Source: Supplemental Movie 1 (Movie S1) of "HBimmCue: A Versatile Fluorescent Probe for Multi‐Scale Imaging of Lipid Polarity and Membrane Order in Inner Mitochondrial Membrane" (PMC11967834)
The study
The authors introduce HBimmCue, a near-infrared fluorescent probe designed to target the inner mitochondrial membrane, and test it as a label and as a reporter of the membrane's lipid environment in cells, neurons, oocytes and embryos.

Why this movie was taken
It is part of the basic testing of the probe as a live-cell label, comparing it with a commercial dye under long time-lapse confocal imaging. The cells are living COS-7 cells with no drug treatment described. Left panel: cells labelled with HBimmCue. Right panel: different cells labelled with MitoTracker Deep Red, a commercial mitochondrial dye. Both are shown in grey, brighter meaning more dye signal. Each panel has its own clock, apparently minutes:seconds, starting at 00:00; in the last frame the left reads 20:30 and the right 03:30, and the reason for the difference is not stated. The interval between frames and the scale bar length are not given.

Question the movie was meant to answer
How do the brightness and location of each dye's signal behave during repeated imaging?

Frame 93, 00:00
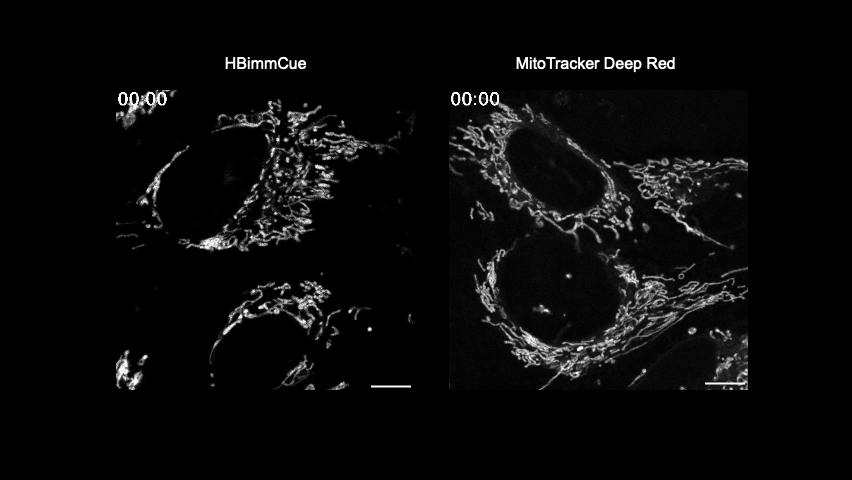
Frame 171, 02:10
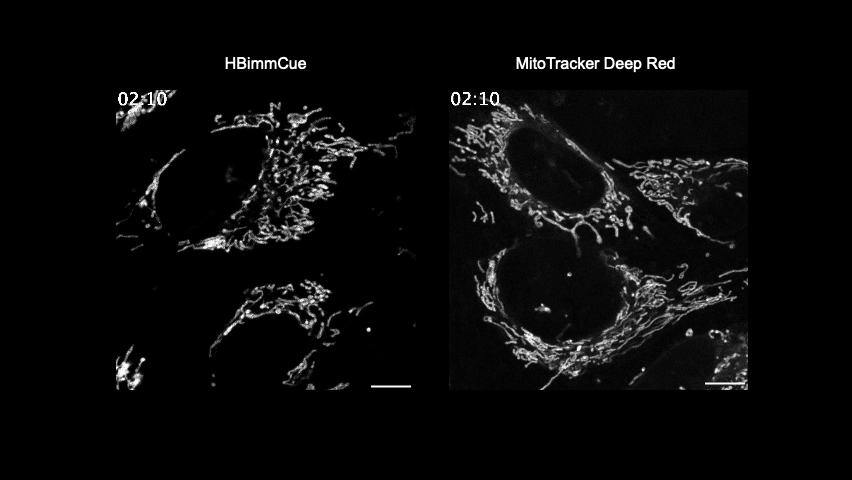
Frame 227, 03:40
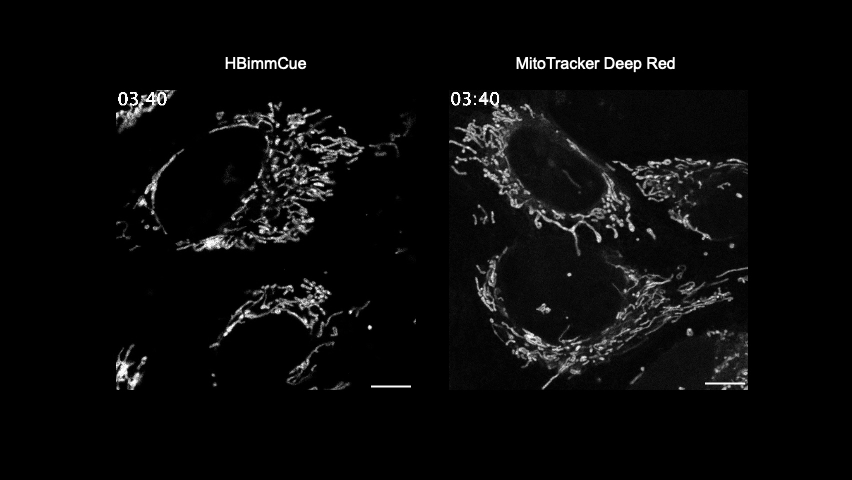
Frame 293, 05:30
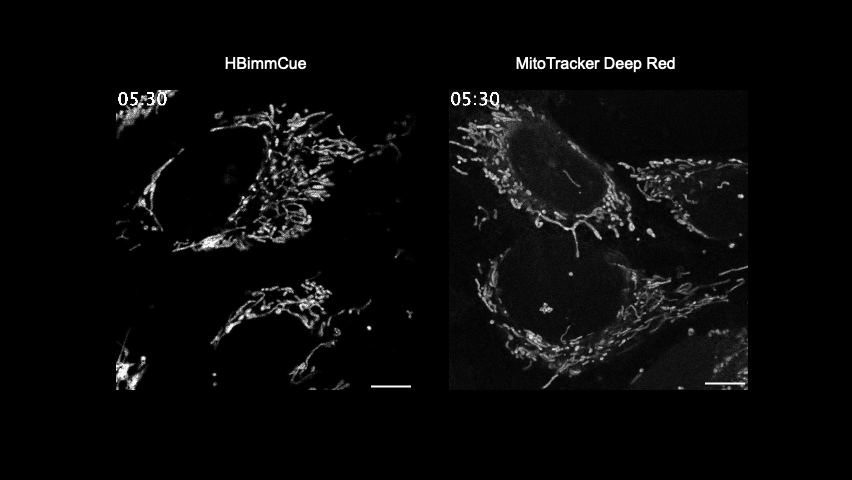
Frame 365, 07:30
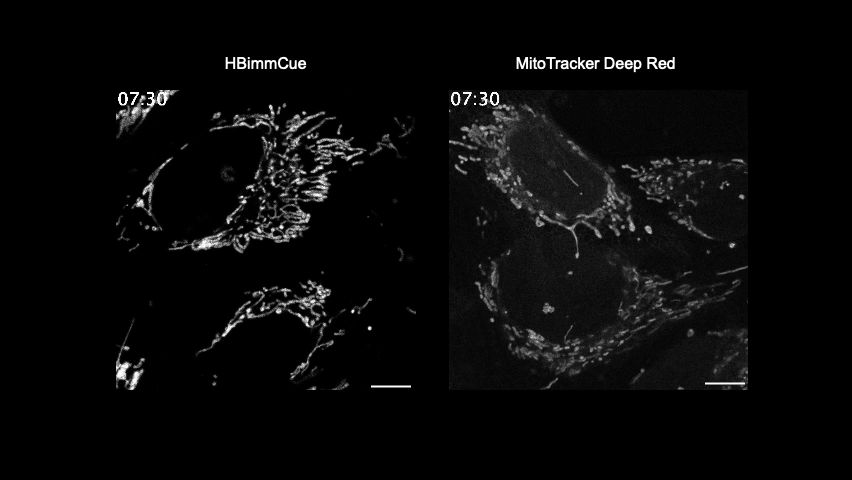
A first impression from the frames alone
Starting mitochondrial shape may predict which cell releases its dye first. Seen: at 00:00 the lower-right corner cell and the upper cell already have rounded or ring-shaped mitochondria and some cytoplasmic haze, while the lower cell has long parallel tubules. The corner cell turns hazy by about 05:30. The upper cell's haze climbs through 12:00. The lower cell's haze rises clearly only after about 14:20, and the right-hand neighbour keeps the best mitochondrial contrast. The lower cell starts with the brightest, densest label, so dye load alone does not obviously set the order. Inference: pre-existing fragmentation or mild stress may lower the light dose needed for partial depolarization, or long connected networks may buffer damage. With only four cells, two of them partly in view, this is a hypothesis.

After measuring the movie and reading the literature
Mitochondrial shape not shown to predict dye-loss order
Four of four neighbouring cells leaked a mitochondrial dye under repeated imaging, to different extents, but the ranking changes with the way leakage and shape are measured, and four cells are too few to say whether starting mitochondrial shape matters.

What could not be tested comes first. The claim needs many whole cells with matched thickness, an independent membrane-potential reporter, a dark or dye-free control and a fission or fusion perturbation. The movie has four cells, two cut by the frame edge. The neighbouring HBimmCue panel is not a clean control, because 89 to 100% of its nuclear pixels are clipped to black.

What is seen: under repeated imaging, 4 of 4 MitoTracker Deep Red cells gain nuclear haze, ending at 51 (upper), 27 (lower), 15 (right) and 13 (corner) grey levels above a stable background. The panel replays from frame 711. Mitochondrial networks shorten during imaging in the three larger cells.

Does starting shape order the cells? The reader is right that the corner cell is the most compact, the lower cell the most tubular, and that rings are commonest in the upper cell at low thresholds. Relative mitochondrial contrast falls in the reader's order, upper and corner before lower and right. But onset is nearly synchronous, 2.3 to 3.2 minutes. Absolute contrast halves in the corner at 7.0 and in the lower cell at 7.7 minutes, in the right at 12.5, and never in the upper, putting the 'resistant' cell early. The right neighbour is second most compact yet keeps the best relative contrast. Across 36 pairings of shape and release measures, rank correlations run from -0.8 to 1.0; the best has uncorrected p 0.04. Within cells, tiles give mixed signs. This neither supports the idea nor excludes it.

Other explanations remain. The corner cell is hazy at time zero, so prior stress and shape are confounded, and only about 26 square micrometres of its mitochondria are visible. The upper cell's total signal rises 1.79-fold while the others fall, suggesting unquenching or geometry; this is inference (quenching of related dyes). Dye per mitochondrial area is similar in all four.

The source paper reports MTDR loss and diffusion to the endoplasmic reticulum (legend). Figure S4E-F could not be displayed, so a per-cell plot there cannot be excluded. Phototoxic dye release is published (PMC8161535). One fibroblast study links fragmentation to greater resistance. In Movie S2 a neighbour with short mitochondria keeps TMRM longer, a loose counter-example from one field.

Verdict: unequal leakage in 4 of 4 cells is real and its kind is known; the shape predictor cannot be judged from this movie.

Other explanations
1. Starting shape sets the order, about 8%. For: compactness vs half-own-maximum timing rho 0.95; ring count vs nuclear haze gain rho 1.0. Against: exact one-sided p for n = 4 is 0.08 and 0.04 at best, among 36 shape-by-release pairs (9 release measures, 4 shape measures), uncorrected; signs conflict (compactness vs haze gain rho -0.8; rings vs half-own-maximum -0.63, vs absolute contrast loss -0.8). The three non-ring shape measures rank cells identically, so they are not independent. The right neighbour, second most compact, keeps the best relative contrast. Within-cell tiles: upper none significant (44 tiles, p>0.05 for anisotropy); lower and right weakly for the idea (aligned tiles keep relative contrast, rho 0.27 p 0.051; 0.39 p 0.069); right haze at 8 min (rho 0.62, p 0.002) and corner contrast (rho -0.75 to -0.77, p about 0.02, 9 tiles) against. The tile test is weak because released dye mixes and mitochondria move.

2. Prior stress with shape as marker, about 20% (overlaps the best reading): supported by 1 of 4 cells (corner, hazy at time 0). Against as a rule: upper and lower start equally clear (1.8) and diverge.

3. Unquenching and geometry as contributor, about 50% (overlaps): upper-cell total rises 1.79-fold while the other three end at 0.66-0.68; quenching of related cationic dyes is known. No lifetime or volume data.

4. Focus drift as main cause, about 10%: shared wobble at 8-10.5 min (a check plot), but nucleus and nucleoli fill steadily with in-focus detail.

5. Local background: a region taken as cell-free between cells also rose from 5 to 12; it may be thin cell edge or dye in medium, so the cell-free corner was used as background.

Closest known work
PMC8161535 (opened, passages) is nearest: MTDR phototoxicity, and for MitoTracker Red early brightening attributed to release on inner-membrane depolarisation, then photodamage-induced dye diffusion with bleaching. Same process. Left over as new: only the untested idea that starting shape orders cells.
PMC11967834 (source, opened): same movie, reports dye loss and ER diffusion.
PMC11853634 (opened, passages): red dyes plus laser cause a reversible pearl-necklace shape; shape is outcome, not predictor.
PMC6994699 (opened, passages): patient fibroblasts with more fragmentation resisted FCCP more; opposite direction, but group-level, chemical and disease-specific.
PMC6009383 (opened, abstract only): CMXRos plus laser on part of a cell depolarises the rest; shape not addressed.
PMC12700901 (opened, passages): concentration quenching of PKMDR and other cationic dyes.
Ten searches, no direct test of starting shape against light-driven release found (28-30 hold those run, eight in all).

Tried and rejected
Using HBimmCue as a no-release control: withdrawn, its display is clipped at black. Display rescaling: background stable. Recovery after frame 711: replay. Dye load per area as cause: equal in 4 of 4 cells, although load per tile did correlate with some lower-cell outcomes (haze at 8 min rho -0.64; relative contrast rho 0.34-0.45). Rank tests on 4 cells: underpowered, mixed signs. Shape positive control: detects break-up in three larger cells but not the corner cell, whose late values are unreliable with about 10 objects. S2 aspect ratios: merged objects, unusable. S3: SIM, no release. Not possible here: many-cell regression, Drp1 or mitofusin perturbation.

